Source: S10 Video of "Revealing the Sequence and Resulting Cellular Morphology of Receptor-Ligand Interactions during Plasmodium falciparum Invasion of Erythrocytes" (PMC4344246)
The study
The authors film live Plasmodium falciparum merozoites, the blood-stage form released when an infected erythrocyte ruptures, as they meet human erythrocytes. They block individual parasite-host interactions one at a time and watch what changes in both cells.

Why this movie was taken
It shows one of these treatments. Merozoites of strain D10 (D10 PfM3') are filmed with RON2 peptide in the medium (10 µg/mL in the methods). The peptide competes with the parasite's own RON2 for a binding groove on the merozoite surface protein AMA1. Single-panel brightfield view, with no fluorescent marker, of a settled layer of erythrocytes at 37°C; 2 frames per second, played at 10× real speed. The printed clock runs from 0 to about 600 s. Coloured arrows and text are the authors' annotations (Con, contact; Def, deformation; Invasion). No scale bar is visible in the two frames seen.

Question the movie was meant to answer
How do merozoites and the erythrocytes they touch behave, in shape and over time, when RON2 peptide is present?

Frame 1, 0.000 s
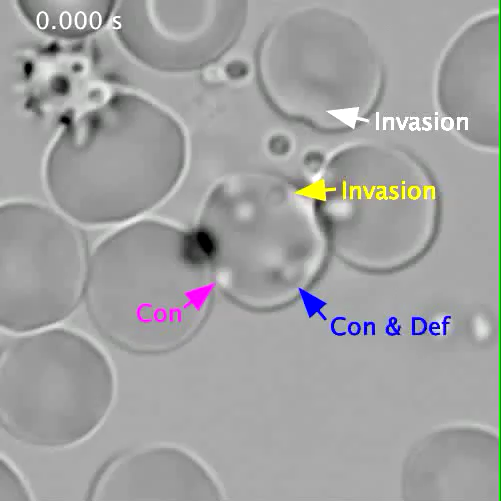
A schizont has probably just burst here, putting its merozoites within reach of fresh erythrocytes. The compact dark body wedged between the central erythrocyte and its neighbour is most likely the hemozoin-filled remnant of the old host, and several small round or refractile bodies of merozoite size lie on and around the central cell.

A merozoite normally sticks loosely at first, then uses EBA and Rh ligands to grip and deform the erythrocyte as it turns its apical end to the membrane. It secretes the RON complex into that membrane, and its surface AMA1 binds the inserted RON2, forming the tight junction through which its actomyosin motor drives it inside. The host then often crenates.

RON2 peptide occupies the AMA1 groove, so it should spare contact and deformation but block junction formation and entry. The authors' labels nevertheless mark two invasions beside one contact and one contact with deformation, so inhibition may be incomplete; no entry can be judged from one frame.

The central erythrocyte has an uneven outline, and the erythrocyte marked for invasion above it has a shallow dent, consistent with merozoites pulling on the membrane. Most neighbours are smooth. One cell is already spiky, its cause unknown, so later crenation must be judged cell by cell.

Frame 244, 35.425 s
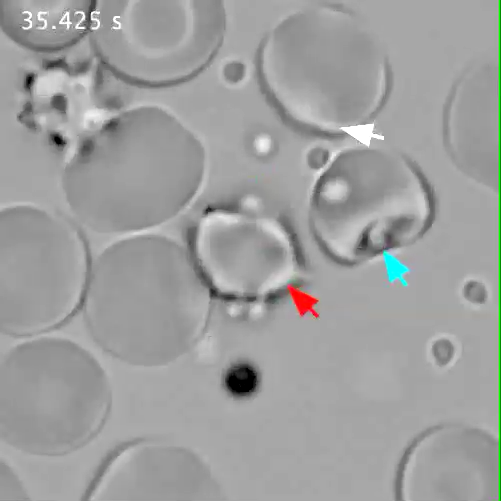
The central erythrocyte passes from local deformation into a whole-cell shape change. Attached merozoites indent its upper edge from about 11 s; from about 22 s the cell turns angular and contracts to a compact body with a dark, jagged rim, merozoites still clinging outside. This looks like the start of echinocytosis. In other work that step follows Rh5-basigin binding, calcium entry and probably release of rhoptry lipid and protein into the host membrane; it still occurs when the junction is blocked (PMC8206130).

At the lower edge the authors mark an invasion starting at about 11 s. The merozoite there fades from a bright body to a faint grey spot inside the outline at 13-26 s, much as internalised merozoites look in untreated cultures. At about 28 s a bright body sits outside at the same place, so the parasite may have come back out, may never have entered, or a second one may be seen. The authors mark two other merozoites on this cell as remaining attached.

The neighbouring erythrocyte shows the earlier step: a merozoite contacts its lower edge at about 20 s and from 23 s pulls the membrane into a deep fold. Such gripping needs EBA/Rh ligands and parasite motor force, not a junction. Another merozoite has sat on its face from the start without folding it.

The dent in the upper erythrocyte relaxes within about 5 s, with no entry resolved. The hemozoin remnant drifts free, so it was not anchored to the central cell.

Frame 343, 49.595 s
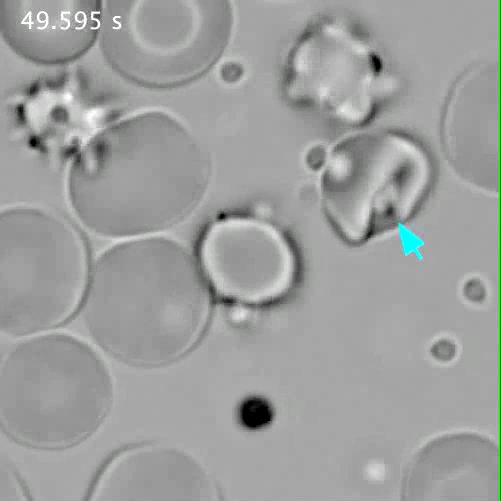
The upper erythrocyte now undergoes clear echinocytosis: from about 37 s its edge straightens between two rising corners where the authors place their invasion mark, by 41-42 s the cell bulges and folds, and over the next 7 s its whole outline breaks into knobs and it contracts. The change starts near the marked site and spreads over the whole cell, as expected if calcium, or lipid released from a merozoite's rhoptries, spreads from a point of attack, rather than from local pulling. The authors mark an invasion here, but I cannot resolve entry, and crenation alone is not proof of it.

The central erythrocyte does not grow spikes. It loses its corners and the point on its lower flank by about 47 s, becoming a smooth, compact sphere, so my earlier "start of echinocytosis" needs qualifying: it is heading toward a spherocyte-like form. It stays narrower than its neighbours, so this is not recovery. At least some attached merozoites remain outside.

The neighbouring erythrocyte is still deeply folded, more than 25 s after gripping began. The fold keeps reshaping, so the merozoite probably keeps its motor active; such long deformation could reflect a stalled junction, but in untreated cultures deformation lasts about 50 s on average and varies widely (PMC10529537).

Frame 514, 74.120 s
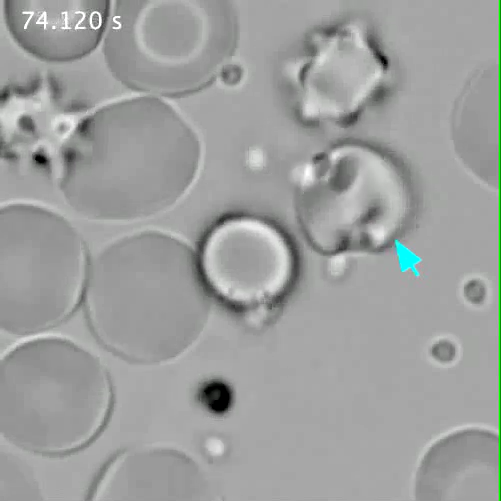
The three erythrocytes now sit at different stages of the response. The upper one sharpens its blunt knobs into discrete spicules and stays contracted through about 74 s, so its membrane has settled into a true echinocyte. No entering merozoite can be resolved.

The central cell rounds further into a small sphere. One merozoite stays fixed to its lower edge throughout, and from about 66 s fine points appear along that edge. My earlier "no spikes" therefore needs softening: this may be a sphero-echinocyte. A merozoite held outside for 25 s after its host has reacted fits attachment and triggering without a working AMA1-RON2 junction, though a fresh arrival could look similar.

The neighbour stays folded until about 70 s, nearly 50 s after gripping began. By 74 s the single deep crease has broken into several smaller indentations and the outline is rounder. On its opposite flank the merozoite present since the start keeps its place on the cell, next to a dark body that has not moved and has probably settled on the glass; one or two others arrive from about 65 s. None folds the membrane there, so the pulling still comes mainly from the first gripped site. The cell shows no spikes yet, so strong deformation alone has not triggered echinocytosis.

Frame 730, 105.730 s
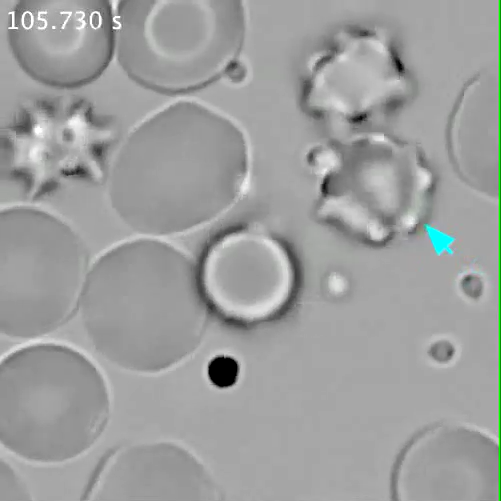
The neighbouring erythrocyte now switches from local deformation to echinocytosis, about 70 s after gripping began. Until about 90 s creases still converge on the merozoite site at its lower edge, so the parasite keeps pulling there. Its opposite flank begins to scallop by 95 s, knobs follow at 100 s, and by 106 s the whole contracted outline is crenated; the authors mark echinocytosis here too. This spread beyond the gripped site again suggests a cell-wide change, calcium or added membrane lipid, probably triggered at a merozoite's apex upstream of AMA1-RON2. My earlier separation of deformation from echinocytosis thus reflects delay, not absence. The second merozoite stays outside on its upper flank; at the gripped site I cannot tell a merozoite from a spicule, so entry remains unproven.

The central erythrocyte loses its fine edge points by about 90 s and stays a smooth sphere, so "sphero-echinocyte" now looks wrong. It is roughly 30% narrower than the disc it was, about what a disc rounding up at unchanged volume would give, so water loss is not needed to explain it. The merozoite at its lower edge is there until about 102 s, then no longer visible; it may have detached or been carried around by cell rotation, as a faint body now sits on the opposite edge. The upper echinocyte does not recover.

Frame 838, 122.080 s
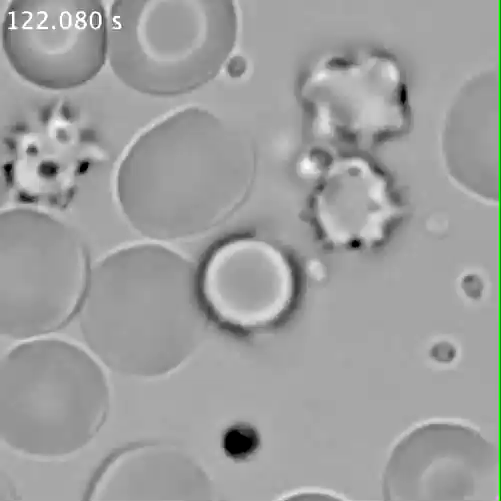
The neighbouring erythrocyte completes its echinocytosis: by about 114 s its broad knobs and last creases give way to a smaller, rounder body, and by 122 s short spicules ring it. Loss of the creases suggests that merozoite pulling has stopped or been overridden; the spicules and rounding fit extra lipid in the outer membrane or a calcium effect. The merozoite on its upper flank, there since before the cell reacted, stays outside throughout, consistent with an attached parasite unable to form a junction. The dark body next to it holds its position while the cell shrinks, so it is probably held by the glass rather than by the host. Entry at the original gripped site remains unresolved.

The central erythrocyte stays a smooth sphere. A small body, probably a merozoite, appears beside it by about 111 s, slides along its edge at 112-117 s, then is separate by 119 s, with no visible indentation. This is weak, reversible contact at most; a spherical host with little spare membrane may be hard to wrap or grip, or the parasite may simply be spent. It could be the merozoite lost from view earlier.

The upper echinocyte remains crenated, more than 70 s after onset.

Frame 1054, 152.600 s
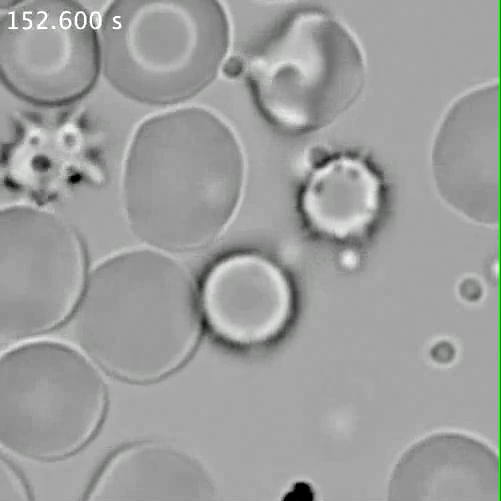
The upper erythrocyte now recovers from echinocytosis. It keeps its knobs until about 132 s, loses most of them by 138-142 s, and by 147 s has a broader, largely smooth outline with a deep cup-like fold, about 100 s after onset. Such reversal argues against permanent membrane damage; calcium removal or redistribution of added lipid could both allow it. It is quick for this response: in untreated cultures the fullest stage alone averages over 6 min, with wide variation (PMC10529537). It is compatible with the authors' invasion label, and so with incomplete block by the peptide, but does not prove it. A rounded dark feature lies at the lip of the fold and a small bright body sits at the flank; either could be a parasite or just folded membrane.

The neighbouring erythrocyte diverges: its spicules become shorter and finer around a rounder body, heading toward a sphero-echinocyte. A merozoite-sized body stays outside at its upper edge throughout, consistent with an attached parasite lacking a working junction. The central cell remains a smooth sphere, and from about 146 s a faint, out-of-focus body hangs beside its flank without denting it.

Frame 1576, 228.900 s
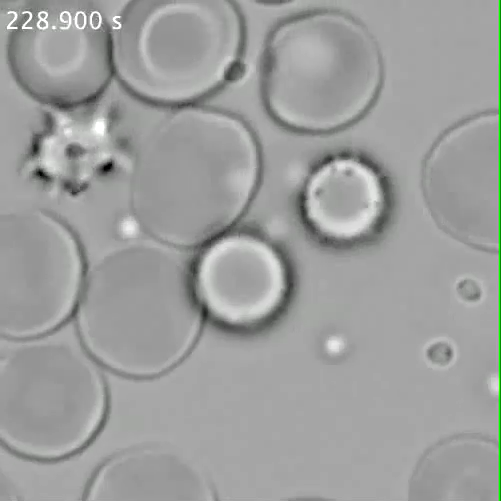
The upper erythrocyte completes its recovery while the two spherical cells do not. Its deep fold is still obvious at 178 s, shallows by 191 s and is gone by 216 s, leaving a smooth, rounded outline nearly 3 min after crenation began. The rounded feature at the lip of the fold disappears with it, so that was probably membrane. A small dark body, however, shows just inside one edge from about 196 s, where the bright flank body had been, and is clear by 222 s. It could be an internalised parasite, fitting the authors' invasion label, or a merozoite stuck to the surface.

The neighbouring erythrocyte shortens its spicules to fine points on an almost spherical body. The dark body beside its upper edge comes loose at about 199 s and drifts away, but a second, fuzzy body stays close to that flank, so not everything has detached. The cell stays contracted.

The central cell remains a smooth sphere. A merozoite-sized body keeps its place just off the sphere's flank from 162 s to 229 s without indenting it, while other bodies drift past; it looks held loosely rather than gripped. Small bodies pass the nearby oval erythrocyte without deforming it, perhaps because they are spent merozoites.

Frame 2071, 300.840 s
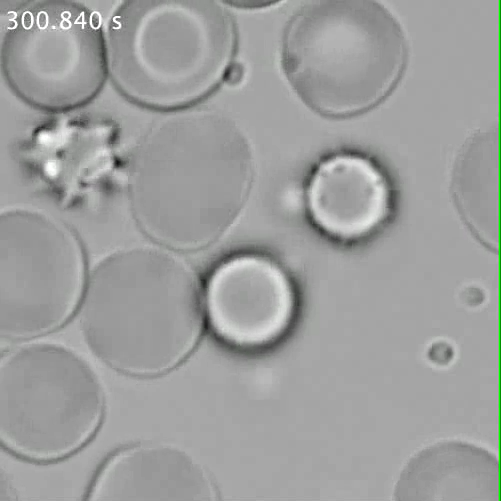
The upper erythrocyte keeps its recovered, rounded shape, and the small dark body stays just inside its edge and becomes sharper. The body shifts from the flank toward the underside by about 276 s and back by 301 s, staying close to the membrane and beside a slightly flattened stretch of outline. This suggests that it is fixed to a rocking cell rather than drifting past. It may be an internalised parasite, which would fit the authors' invasion label and an incomplete block by the peptide, though a merozoite stuck above or below the cell would look similar.

The central sphere and the finely spiculated neighbour do not relax, beyond the time the upper cell needed. This need not mean lasting damage, because invaded cells in untreated cultures hold their fullest echinocyte shape for over 6 min on average (PMC10529537). The merozoite-sized body beside the sphere stays near its flank until about 277 s and then fades from focus or leaves; the fuzzy body beside the neighbour is still there.

Beside them, a merozoite-sized body stays on the rim of a target-shaped erythrocyte without denting it, suggesting adhesion without an active grip. Two settled bodies also stay put, probably spent merozoites.

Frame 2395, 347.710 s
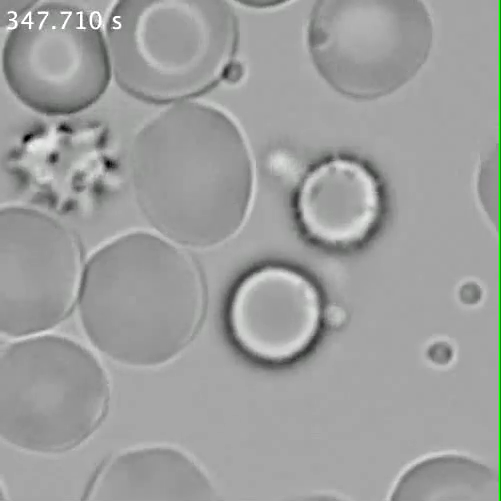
The central erythrocyte stays a tense, smooth sphere, and a merozoite-sized body again holds to its edge without drawing the membrane around it. The body, lost from view since about 280 s, is back at the same flank by 323 s and shifts gradually along the rim through 348 s, staying in contact. With a companion at this flank from about 150 to 277 s as well, this is probably the same parasite moving in and out of focus. A rolling cell is probably carrying it, though it could be a merozoite gliding over the surface. With no dent or renewed shape change, this looks like adhesion without an active grip.

The neighbouring erythrocyte keeps its fine points. The out-of-focus body beside it moves around the cell in the same direction as its surface points, so it may be tethered.

The upper erythrocyte stays rounded, and the dark body keeps its place just inside the edge as the whole cell drifts. This strengthens the case that the body is attached or internalised, but cannot distinguish between them. Neither contracted cell recovers.

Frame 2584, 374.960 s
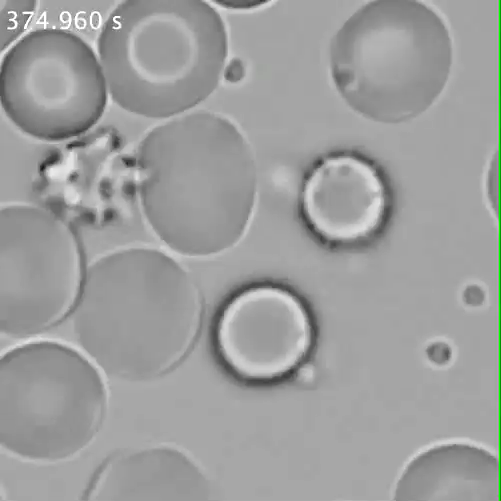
The central erythrocyte now appears to roll as a tense sphere, carrying its merozoite-sized body with it. The body moves from the flank to the lower edge while a small irregularity on the cell's rim turns through a similar angle. This favours tethering to a rotating cell over the gliding I considered earlier. The membrane is still not drawn around it, so this is probably adhesion without a tight junction or an effective motor-driven grip.

The body beside the target-shaped erythrocyte stays nearly still as that cell shifts away and a narrow gap opens. My earlier reading of adhesion there was too firm; it may simply have settled on the glass.

The upper erythrocyte stays relaxed, and its dark body again keeps its place just inside the edge as the cell drifts and turns, still either attached or internalised. The contracted neighbour keeps its fine points. The unrelated spiky cell drifts against the oval erythrocyte, which stays smooth, so brief contact does not spread echinocytosis.

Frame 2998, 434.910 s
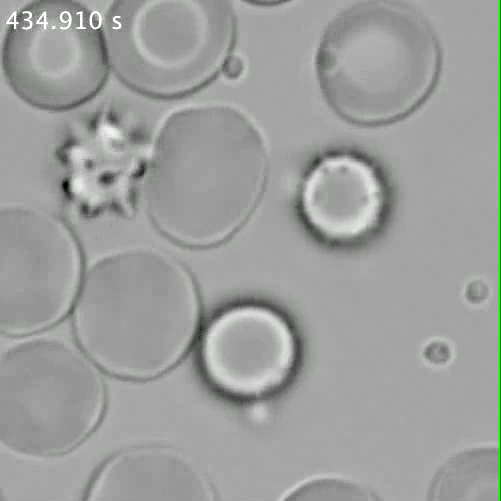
The two reacted erythrocytes hold their contracted shapes, now more than 5 min after they changed, while the upper cell recovered within about 3. This is not yet abnormal: in untreated cultures the fullest stage of echinocytosis averages over 6 min and recovery takes longer still (PMC10529537). Slow recovery and lasting loss of membrane area therefore both remain possible, and the movie cannot separate them.

The central sphere drifts against a smooth erythrocyte by about 405 s and stays beside it without changing that cell's shape. Its merozoite-sized body swings back and forth around the lower edge, roughly in step with the irregularity on the rim, and a slight gap sometimes shows between body and cell. A second body shows beside the first at about 379-384 s. A flexible tether to a rocking cell now fits better than close apical attachment, and no tight junction is evident.

The upper erythrocyte rocks too, carrying its dark body along just inside the edge. The authors point to this body at about 407-413 s with the arrow they used for the marked invasion, so they evidently take it for the parasite that entered; by eye a merozoite on the surface is not excluded. The oval erythrocyte stays smooth after about a minute beside the spiky cell, so echinocytosis is still not spreading by contact.

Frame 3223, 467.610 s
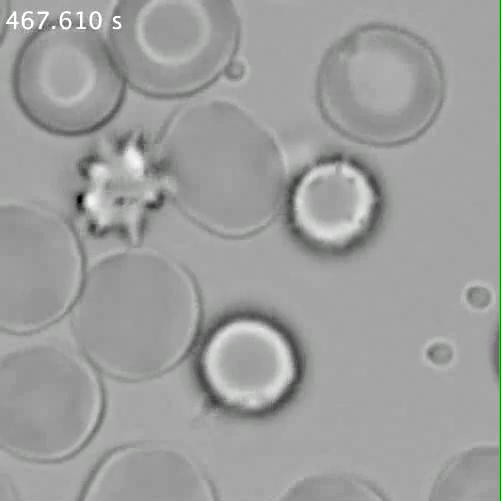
The central erythrocyte stays a tense sphere, and its attached body now stands off the membrane. From about 446 to 458 s it hangs clear of the lower edge, two-lobed and then drawn out like a stalk as it swings around the cell. This strengthens the flexible-tether reading and argues against a tight junction, which would hold a merozoite's apex flush to the host. In other work, blocking AMA1-RON2 leaves merozoites tied to the echinocyte by long membrane tethers that rise beside the attachment site (PMC8206130), so this may be such a tether, possibly holding two merozoites; no tether membrane is resolved here. The body blinks in and out of focus at 462-467 s but returns each time beside the same small irregularity on the rim, so it has not let go. Entry is not shown.

The finely spiculated neighbour does not relax. It comes up against the smooth oval erythrocyte, which keeps its smooth membrane.

The upper erythrocyte stays relaxed while its dark body travels from flank to upper edge, probably as the cell turns. The body looks fainter, probably from a change in focus, so attached and internalised remain indistinguishable.

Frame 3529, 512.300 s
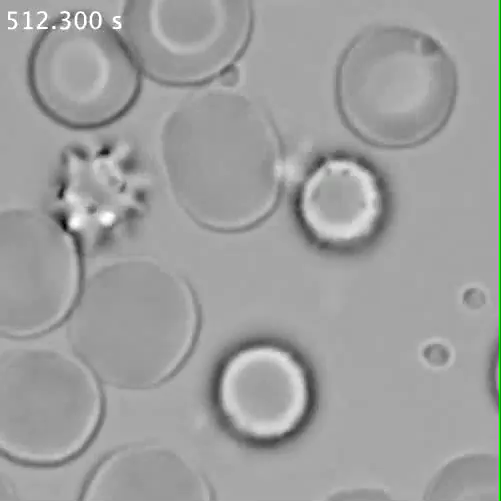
The attached body beside the central sphere now resolves into two: from about 472 to 477 s two merozoite-sized bodies lie apart, one near the rim and one farther out. The two-lobed stalk seen before was therefore probably two linked or separately tethered merozoites. Both follow the drifting sphere to about 505 s with a narrow gap, as expected of flexible tethers rather than tight junctions. By 512 s neither is clear, and release cannot be told from a focus change. The sphere shows no dent or recovery.

The upper erythrocyte stays relaxed and smooth while its dark body travels steadily over the top from one flank to the other, always just inside the rim, and becomes sharper. The cell is probably turning with the body fixed to it. The lack of protrusion leans toward an internalised parasite, and so incomplete block, but a merozoite stuck on the upper or lower face could look the same.

The neighbour keeps its fine points. The spiky cell leaves the oval erythrocyte, which remains smooth.

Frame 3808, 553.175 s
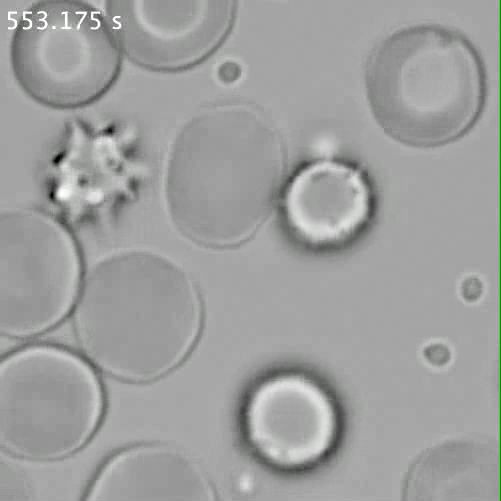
The central erythrocyte is still a tense sphere with at least one merozoite-sized body loosely attached, so the loss from view at 512 s was a focus change, not release. Two small bodies are back beside it by 526 s. One lies at its flank from 533 to 546 s, and at 553 s one stands clear of its lower edge. This movement with the drifting host again fits a flexible tether, not a tight junction. The membrane neither dents nor relaxes.

The finely spiculated neighbour turns, and its out-of-focus body moves over the top in the same direction as its surface points, which supports tethering there too.

The upper erythrocyte shows a clearer, off-centre pale dimple, suggesting a return toward a disc shape, though tilt could contribute. Its dark body moves back along the rim and fades by 553 s without visibly leaving, so entry stays unproven.

The target-shaped erythrocyte drifts away from the body at its rim, which stays put, confirming that this one was not firmly attached.

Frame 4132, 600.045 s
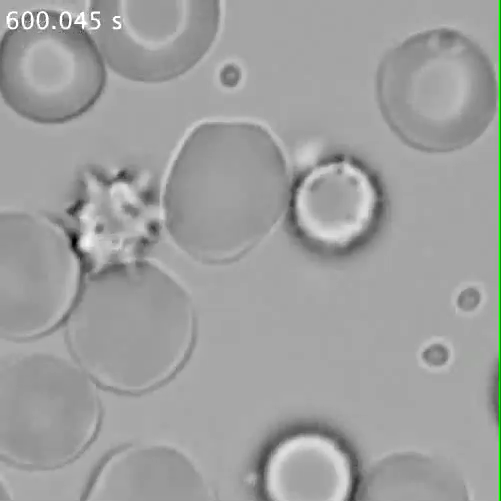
The upper erythrocyte ends the movie close to a normal disc: its pale dimple becomes more centred and rounder by 600 s, so the membrane changes behind its crenation have largely reversed. The dark body had only faded with focus and is sharp again, just inside the rim in the thick part of the cell, with no protrusion. After nearly 7 min of moving with this cell, and given the authors' invasion mark and arrow, internalisation is the likelier reading and would fit incomplete block by the peptide, but without seeing entry I cannot exclude a merozoite stuck on one face.

The other two reacted cells do not relax before the movie ends. The central sphere drifts with a small body beside it, intermittently visible and at its flank at 600 s, still without an indentation. The neighbour keeps its fine points, and its out-of-focus body shifts along its upper side but remains outside. Parasites held outside a reacted host fit triggering without junction formation; persistent rounding alone does not, because an invaded cell can also stay round this long.

The oval erythrocyte grows slightly angular between its crenated neighbours but forms no spicules; crowding or tilt probably explains this.

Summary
Free merozoites attach to erythrocytes, grip and deform them through EBA/Rh ligands and their motor, and trigger shape change after Rh5-basigin binding, probably through calcium entry and rhoptry lipid released into the host membrane (PMC8206130). AMA1-RON2 binding forms the junction needed for entry. Three erythrocytes reacted here. The central cell, with several merozoites on it, contracted by 35 s and was a smooth sphere by about 50 s. The upper cell changed shape from about 37 s and was crenated by 49 s, began recovering at 132-147 s, was smooth by 216 s and showed a disc-like dimple by 600 s. The neighbouring cell was folded from 23 s, crenated at 95-106 s, then became a finely spiculated sphere. Neither contracted cell recovered by 600 s. Merozoite-sized bodies stayed loosely associated with both, without visible indentation, while a dark body moved with the recovered cell from about 196 s. The central sphere is roughly 30% narrower than the original disc, as rounding at unchanged volume would give, so water loss is not required.

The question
The movie answers partly. With RON2 peptide present, merozoites still contact and deform erythrocytes, and these cells still crenate or round up, as expected if those steps lie upstream of AMA1-RON2. The 23-106 s sequence in the neighbour shows long deformation before crenation; frames at 105, 300 and 600 s show the diverging host fates. Bodies remaining outside at 434 and 600 s fit failed junction formation, and the authors mark two merozoites on the central cell as remaining attached. However, they also mark invasions on the upper and central cells at 0 s and the start of another on the central cell at about 11 s. At that last site a merozoite became a faint spot inside the outline at 13-26 s, then a bright body lay outside from 28 s. The dark body in the upper cell, to which the authors point again at about 410 s, is probably internalised, suggesting incomplete block. I saw no completed entry, and one movie cannot measure the peptide's effect.

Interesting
1. One host recovers within about 3 min, while two stay spherical to the end. This divergence is not specific to the peptide: in an untreated movie of this study one cell contacted by two merozoites stays a sphere to 180 s while another crenates and relaxes, and the fullest echinocyte stage averages over 6 min in other untreated cultures (PMC10529537). The number of merozoites attacking a cell may matter. Fluorescent merozoites, a host calcium dye and later culture would link entry, calcium and recovery.

2. Two bodies swing around the central sphere, standing clear of its edge (about 446-505 s). They may be held by membrane tethers like those seen when AMA1-RON2 is blocked (PMC8206130). Association is fairly certain, its nature a guess. Membrane dye, RON4 staining or electron microscopy could test this, as could heparin, which should release ligand-based contacts.

3. The neighbour was gripped for about 70 s before crenating, long but within the wide range of untreated cells (mean about 53 s; PMC10529537). Triggering may need a rare apical event, or the second merozoite, on that cell from the start, may have caused it. The delay is fairly certain. Optical tweezers placing single merozoites, with calcium imaging and Rh5 or basigin antibodies, could separate these.

